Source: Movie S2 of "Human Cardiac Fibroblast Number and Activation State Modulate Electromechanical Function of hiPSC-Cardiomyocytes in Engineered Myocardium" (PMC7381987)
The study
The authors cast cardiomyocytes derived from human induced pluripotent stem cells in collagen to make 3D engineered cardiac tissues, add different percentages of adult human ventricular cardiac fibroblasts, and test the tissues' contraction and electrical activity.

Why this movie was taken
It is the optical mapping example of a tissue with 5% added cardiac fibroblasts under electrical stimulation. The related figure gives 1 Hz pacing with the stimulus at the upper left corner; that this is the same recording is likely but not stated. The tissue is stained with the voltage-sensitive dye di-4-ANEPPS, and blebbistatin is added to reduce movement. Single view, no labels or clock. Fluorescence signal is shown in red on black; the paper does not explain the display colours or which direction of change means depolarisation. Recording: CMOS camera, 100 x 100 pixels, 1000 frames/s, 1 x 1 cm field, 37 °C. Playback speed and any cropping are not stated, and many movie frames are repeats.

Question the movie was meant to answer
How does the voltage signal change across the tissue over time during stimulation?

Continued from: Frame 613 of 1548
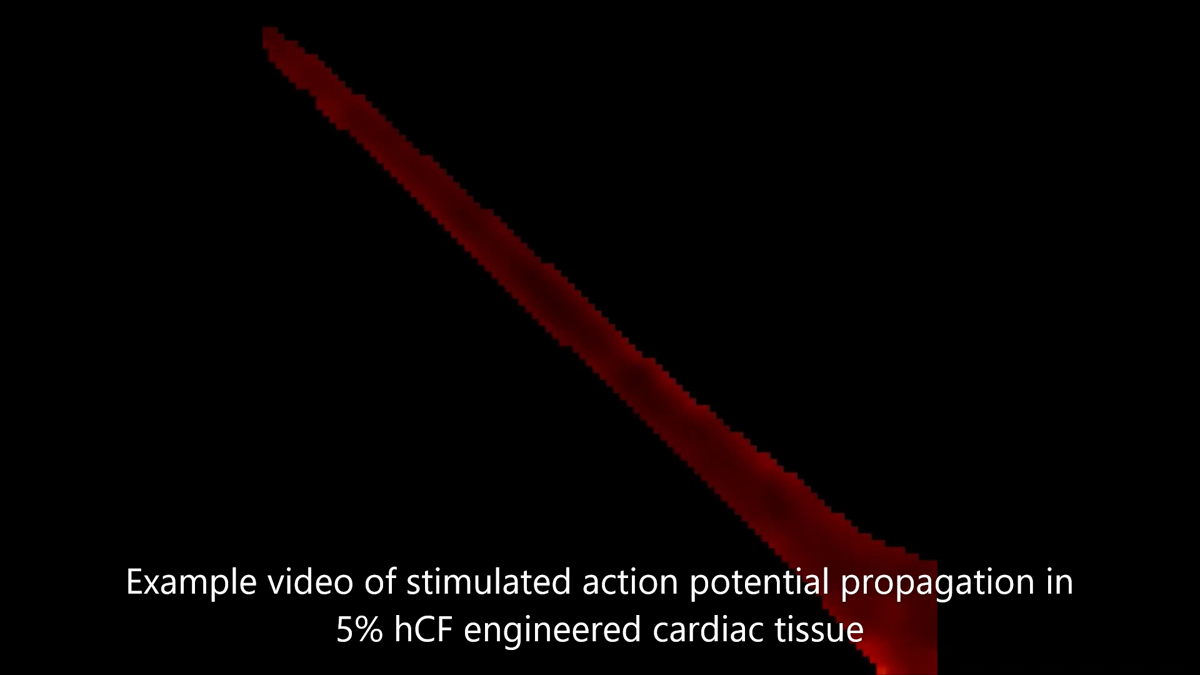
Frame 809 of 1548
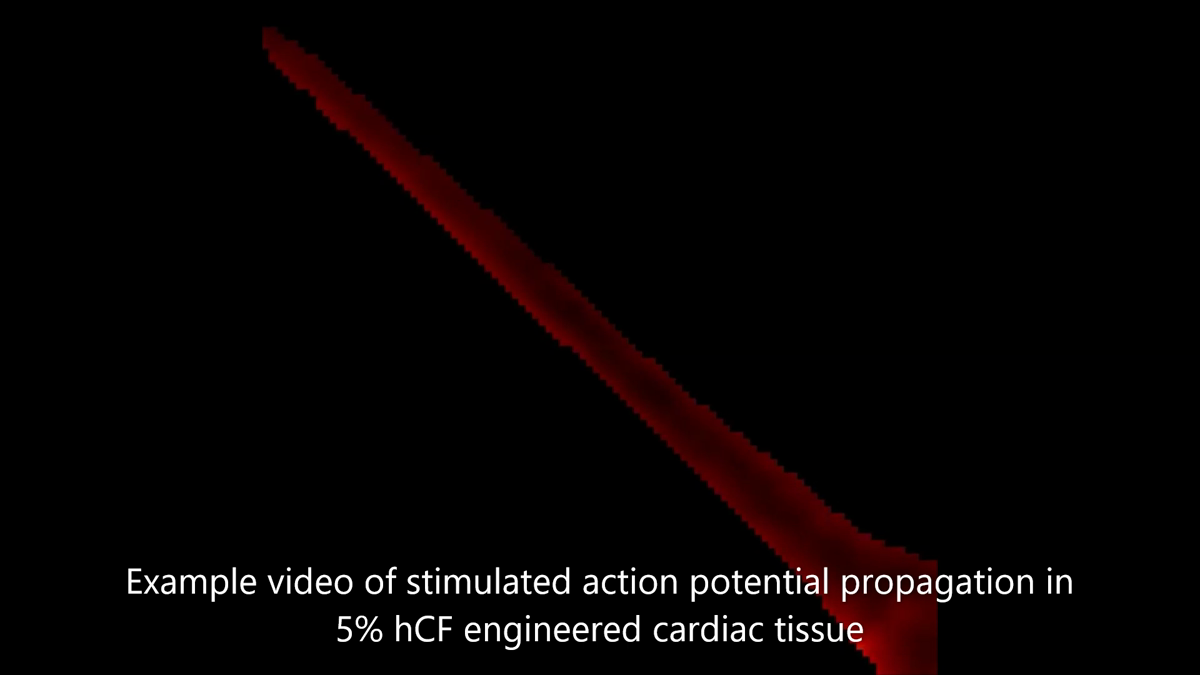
The cardiomyocytes stay in diastole, with no front entering from the narrow tip or arising elsewhere. The first beat took longer to cross the strip and recover than the spacing of these observations, so a second full beat is unlikely to have been missed. Human iPSC-derived cardiomyocytes often fire spontaneously, which is commonly blamed on weak inward rectifier current, although engineered heart tissues with near-adult resting potentials also beat on their own [PMC5918194]. Here nothing reaches threshold, and the mean di-4-ANEPPS signal, averaged across both flanks, creeps down or stays level rather than climbing. That gives no sign of a diastolic drift toward threshold, though slow baseline drift could hide a small one. Sodium channels have probably largely recovered by now, so the tissue is likely waiting for a stimulus rather than still refractory.

The imbalance reverses between flanks several times along much of the strip, without travelling lengthwise. This favours small sideways motion or a processing effect over local voltage. The patch at the far edge of the flared end, left open earlier, brightens and fades roughly with the flank on its side and does not spread, so it is probably part of the same fluctuation rather than an ectopic focus.

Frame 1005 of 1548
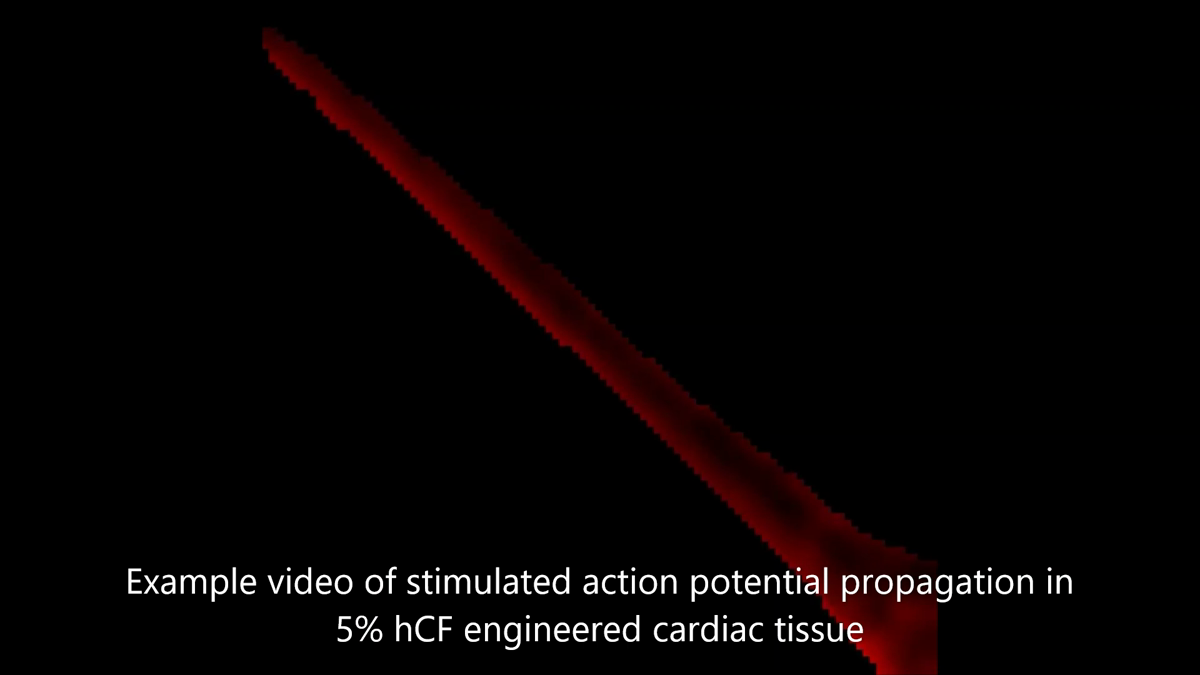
The cardiomyocytes remain in diastole. No region depolarises across its full width and no front advances, so the quiet period has now lasted at least about as long as the whole first beat, from upstroke to recovery. In other preparations, coupled fibroblasts, with their less negative resting potential, can partly depolarise myocytes and promote spontaneous firing. With 5% added, any such current is apparently too small, or spread over too many coupled myocytes, to bring this tissue to threshold. That fits a strip under the control of its stimulus, but only the next beat can show that it stays excitable.

The di-4-ANEPPS imbalance swings from one flank to the other and back, passing through a nearly even state each way. As one side brightens the other dims, over much of the strip's length and without a sharp lengthwise front. This again favours slight sideways motion or processing over voltage, and makes a small diastolic depolarisation hard to detect.

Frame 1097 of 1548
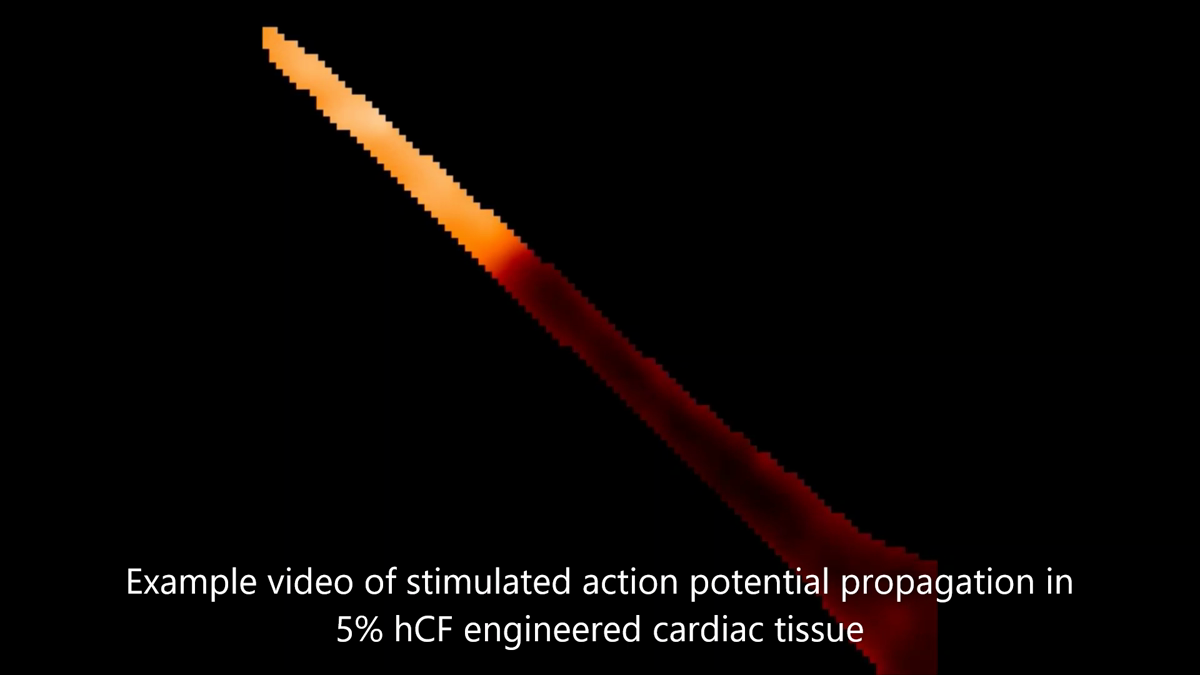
The cardiomyocytes fire a second action potential, confirming that the strip recovered its excitability during the quiet period. The narrow tip shows no lasting brightening in advance; its signal rises only as the foot of the wave itself, which then runs lengthwise at a nearly even pace over more than a third of the strip while the flared end rests. The same entry point and direction support pacing at or just beyond the tip over an ectopic focus. The beats start almost exactly 1,000 movie frames apart, which would fit 1 Hz if each frame represents 1 ms, but playback is not stated.

Similar progress to the first beat suggests that inward current and gap junctions again supply ample current despite the added fibroblasts.

The di-4-ANEPPS signal peaks some distance behind the front. Depolarisation may continue after the fast upstroke, perhaps through calcium current, but the optical upstroke is also blurred, because each pixel averages light from cells firing at slightly different times, as known in other hearts [PMC6798176]. The movie cannot separate the two. The tip has already dimmed slightly but remains depolarised.

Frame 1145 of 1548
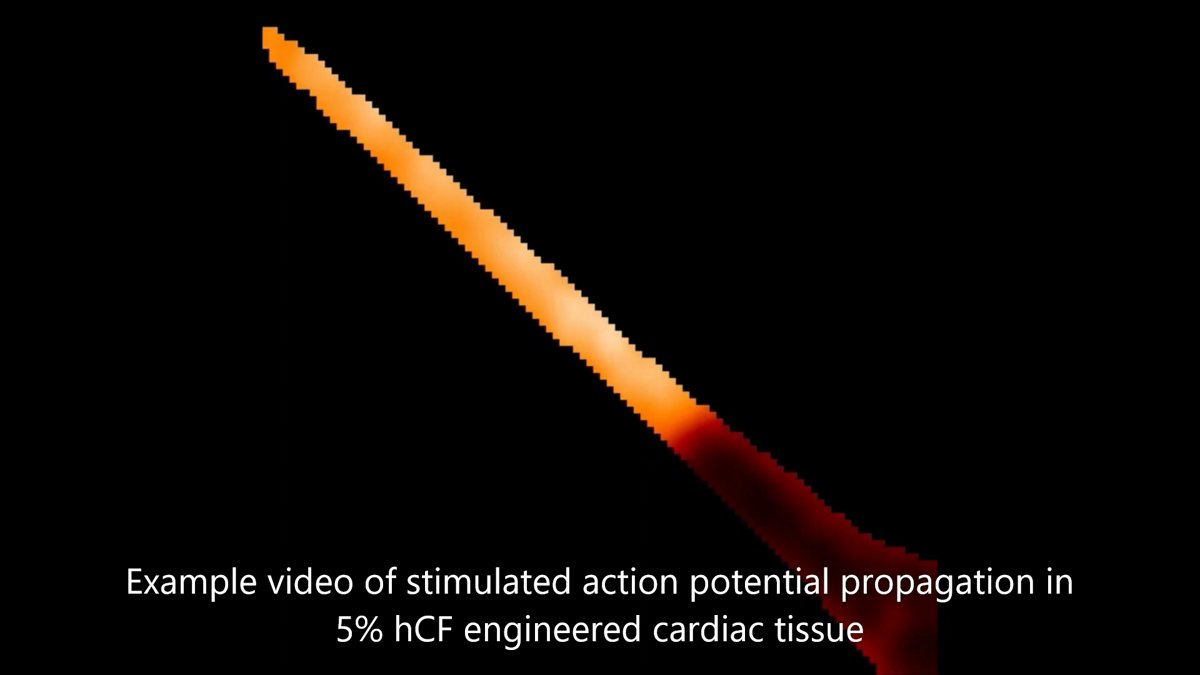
The cardiomyocytes carry the second action potential past mid-strip to the start of the widening neck, while the flared end rests. The full-width front again moves at a nearly even pace without stalling, repeating the first beat's progress here. Sodium channels and gap junctions therefore probably recovered enough during diastole to support similar conduction despite the added fibroblasts. The visible field is 100 outline steps across, which matches the camera's 1 cm field at 0.1 mm per step; if movie frames are also 1 ms, the wave moves at about 8 cm/s. That is slow beside adult ventricle, plausibly because iPSC-derived cells are small and have immature sodium current and coupling.

Peak di-4-ANEPPS signal follows the front at a distance, as before, which fits a slower late depolarisation or optical blurring. The tip fades further but stays depolarised, consistent with early relaxation. One flank becomes stronger behind the front, but similar shifts in resting tissue make a local voltage difference unlikely.

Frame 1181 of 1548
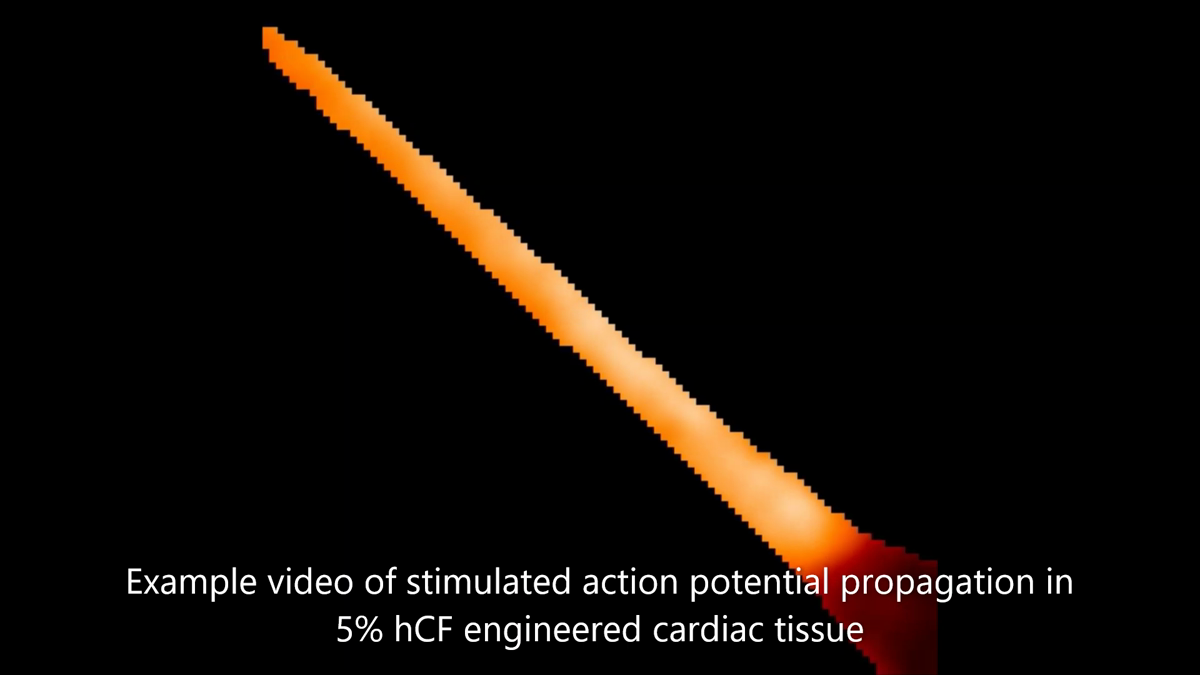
The cardiomyocytes carry the second action potential through the widening neck, leaving only the flared end at rest. The front keeps close to the roughly 8 cm/s estimated earlier, under the same timing assumption, and spans the full width. This repeats the first beat's crossing: the gradual widening of the neck again causes no visible delay, so gap junctions and inward current probably retain enough reserve to excite the wider tissue despite the added fibroblasts.

Behind the front, no segment has returned to rest, so recently excited tissue is probably still refractory and the wave keeps running one way. The tip's di-4-ANEPPS signal dims a little further, consistent with early repolarisation in the cells that fired first. The strong signal spreads into the neck, where a bright patch sits closer to the front than the earlier peak did. The same spot was bright in the first beat, so it probably marks tissue that gives a larger signal, through thickness, dye or processing, rather than a change in the timing of depolarisation. The flank imbalance strengthens, then largely evens out in the neck, still without implying a stable transverse voltage difference.

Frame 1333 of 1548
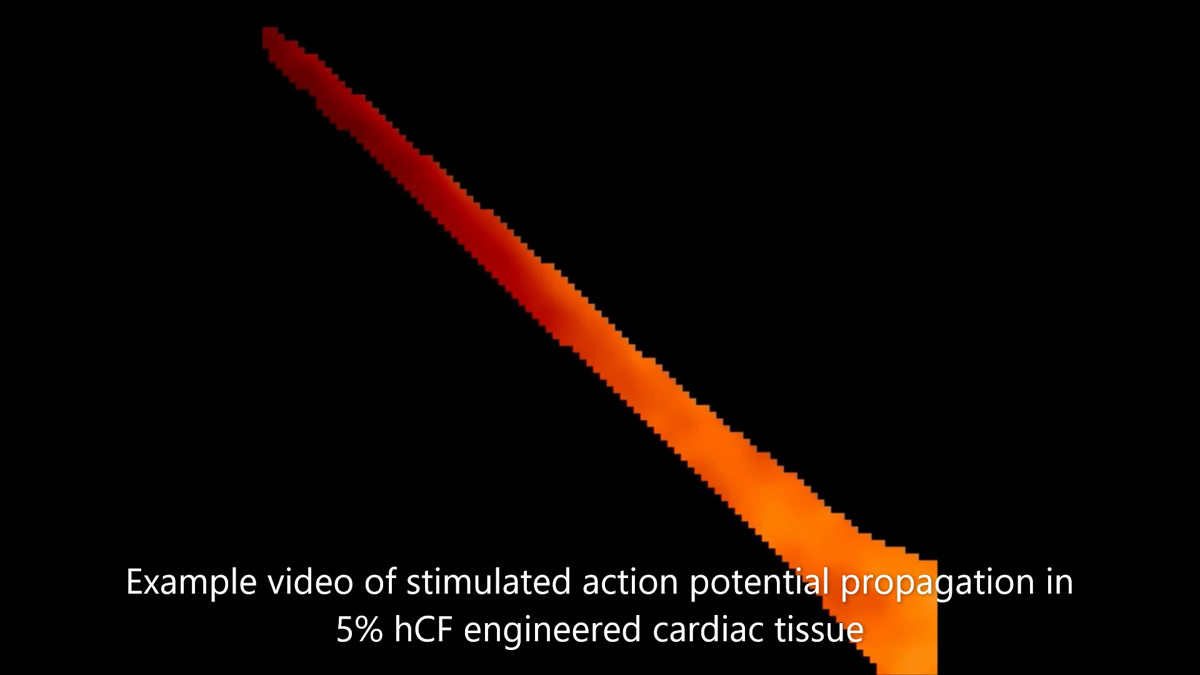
The cardiomyocytes complete the second activation and start repolarising from the narrow tip. The front slows again on entering the flared end, to about half its speed in the neck, and crosses it without block. Because the slowing repeats at the same place, it belongs to the tissue there: the abrupt widening probably loads the excited cells more heavily, or coupling is weaker near the anchor. The whole visible strip is then briefly depolarised together; any re-entrant wave would find no recovered tissue to enter. The tip's di-4-ANEPPS signal falls first, and recovery has now spread nearly to mid-strip, while the neck and flared end dim more slowly and remain depolarised. This repeats the first beat's order, so repolarisation is reproducible despite the added fibroblasts. The tip's action potential lasts about 0.2 s to half recovery and 0.25 s to 80% recovery, if movie frames are 1 ms.

The slow dimming in the neck probably reflects calcium current waning against growing potassium current, before the faster fall already seen at the tip.

For a time, opposite flanks lag in the narrow half and the neck. A uniform sideways shift, which I suggested earlier, cannot alone explain this; slight bending, rotation or processing could, and local recovery differences remain unproven.

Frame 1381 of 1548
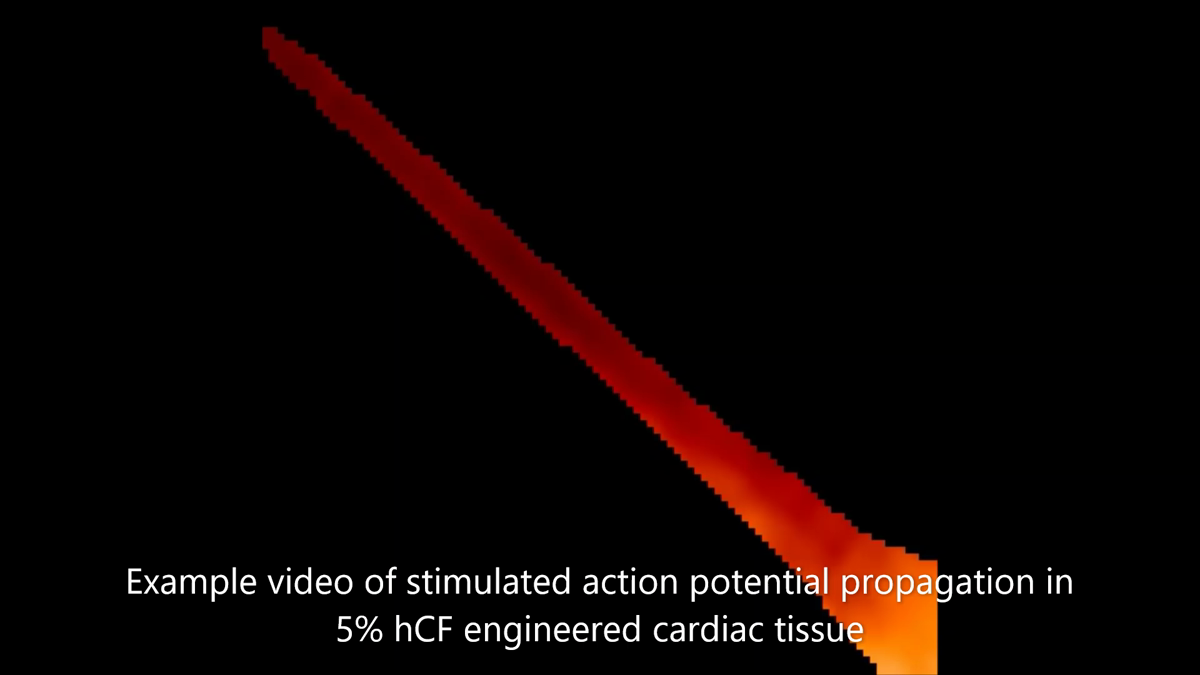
The cardiomyocytes repolarise past mid-strip and into the neck, while the flared end stays depolarised. The narrow half's di-4-ANEPPS signal settles close to its resting level, so potassium currents probably dominate there and sodium channels are regaining availability, although no new upstroke appears. The first beat looked much the same at a similar delay after activation, which suggests that both action potential duration and recovery order repeat from beat to beat. The far part of the flared end again hardly fades, as expected for the last cells to fire, but its neck side has begun to recover.

Recovery in the neck is uneven: a patch on one flank dims ahead of the main boundary and joins the recovered tissue, leaving the opposite flank high. Before this, the early-recovering flank was the one lagging nearer mid-strip. A similar reversal occurred in the first beat, whereas the swings at rest tilt narrow half and neck almost always the same way. I was therefore too quick to favour drifting baseline alone. Motion that bends the strip during each beat, or a real local difference in recovery, now deserves more weight, but two beats cannot decide between them.

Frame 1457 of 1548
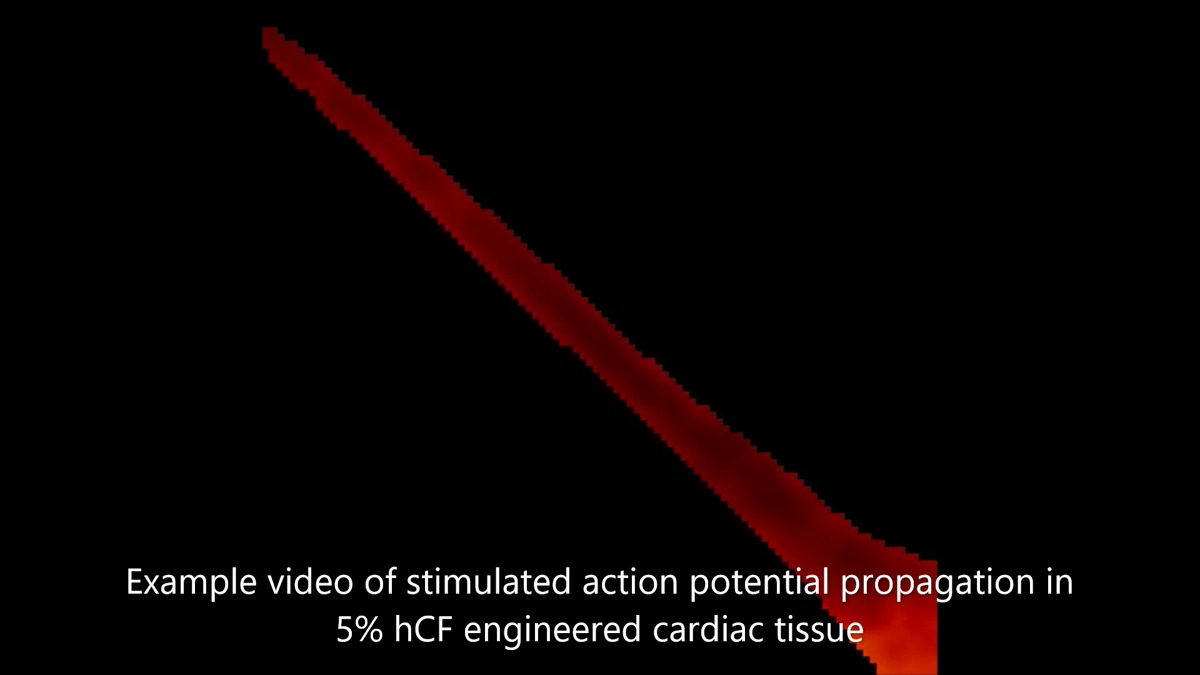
The cardiomyocytes of the neck finish repolarising, leaving only the far part of the flared end clearly depolarised. Their di-4-ANEPPS signal falls fast at first, then tapers toward rest, as in the first beat; potassium currents probably lose driving force as the membrane nears rest. The flared end fades more gradually, its neck side first, so recovery still follows activation order. Neighbouring recovered cells should draw repolarising current from it through gap junctions, yet its far part lags by more than its late activation alone would give. A longer action potential there is therefore likely, as in the first beat.

The lagging flank of the neck drops within the first few frames, then the opposite flank becomes the stronger one before the balance swings back. That swing continues after repolarisation, so residual motion or processing is certainly present. It tilts the narrow half and neck the same way, however, so it does not by itself account for their opposite lags during recovery, and a local recovery difference stays open. The lingering depolarised end triggers no new wave in the recovered strip, so this beat too shows no re-entry so far.

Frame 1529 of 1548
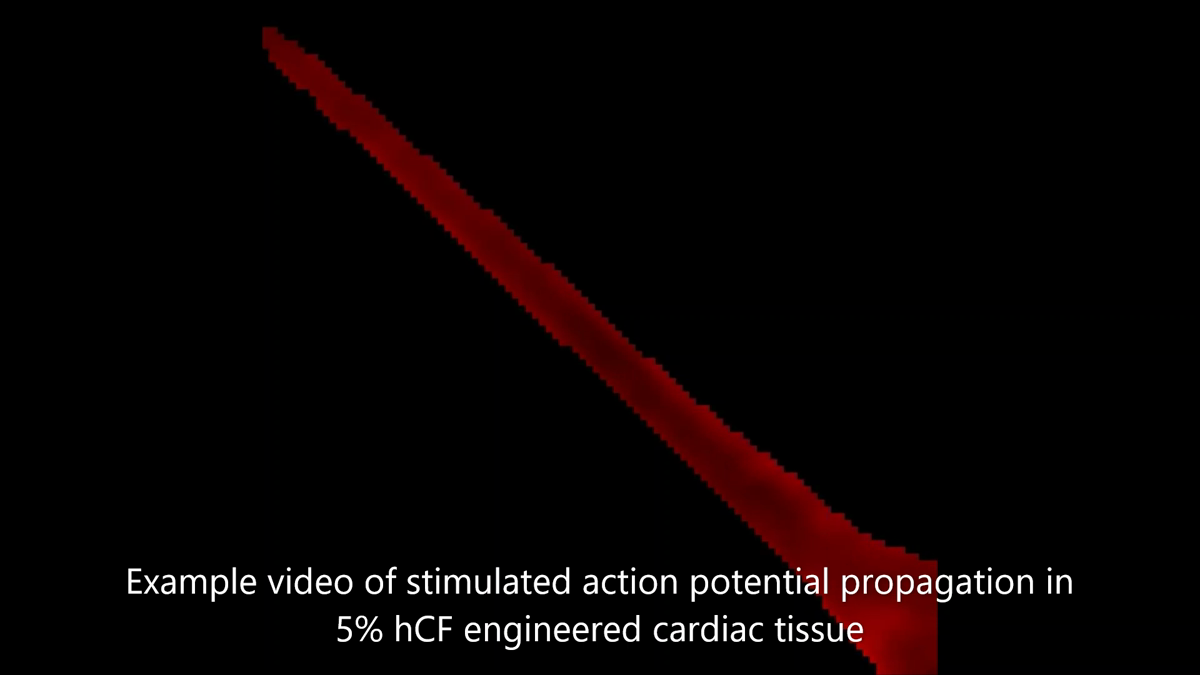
The last depolarised cardiomyocytes, in the far flared end, repolarise, and the strip returns to diastole after its second beat. Their di-4-ANEPPS signal was already about half recovered when the interval began; it keeps falling for roughly the first half of the interval, then levels off, much as in the first beat. The final fall is less steep than in the neck, so potassium current probably gains the upper hand more slowly there, or cells recovering at different times share the same pixels. One edge of the flared end lingers a little above the neck, but it stood above the neck by a similar margin between the two beats, so a standing baseline or motion effect is more likely than late recovery.

No new front follows, so the second beat also ends without visible re-entry or a propagated afterdepolarisation. Both beats cross the strip from the narrow tip and recover in the same order, so this tissue with 5% added fibroblasts conducts repeatedly as one coupled unit. Whether the fibroblasts slow conduction or alter action potential duration needs comparison with other tissues. The whole-strip flank imbalance keeps reversing at rest, which still argues against reading it as a fixed transverse voltage difference.

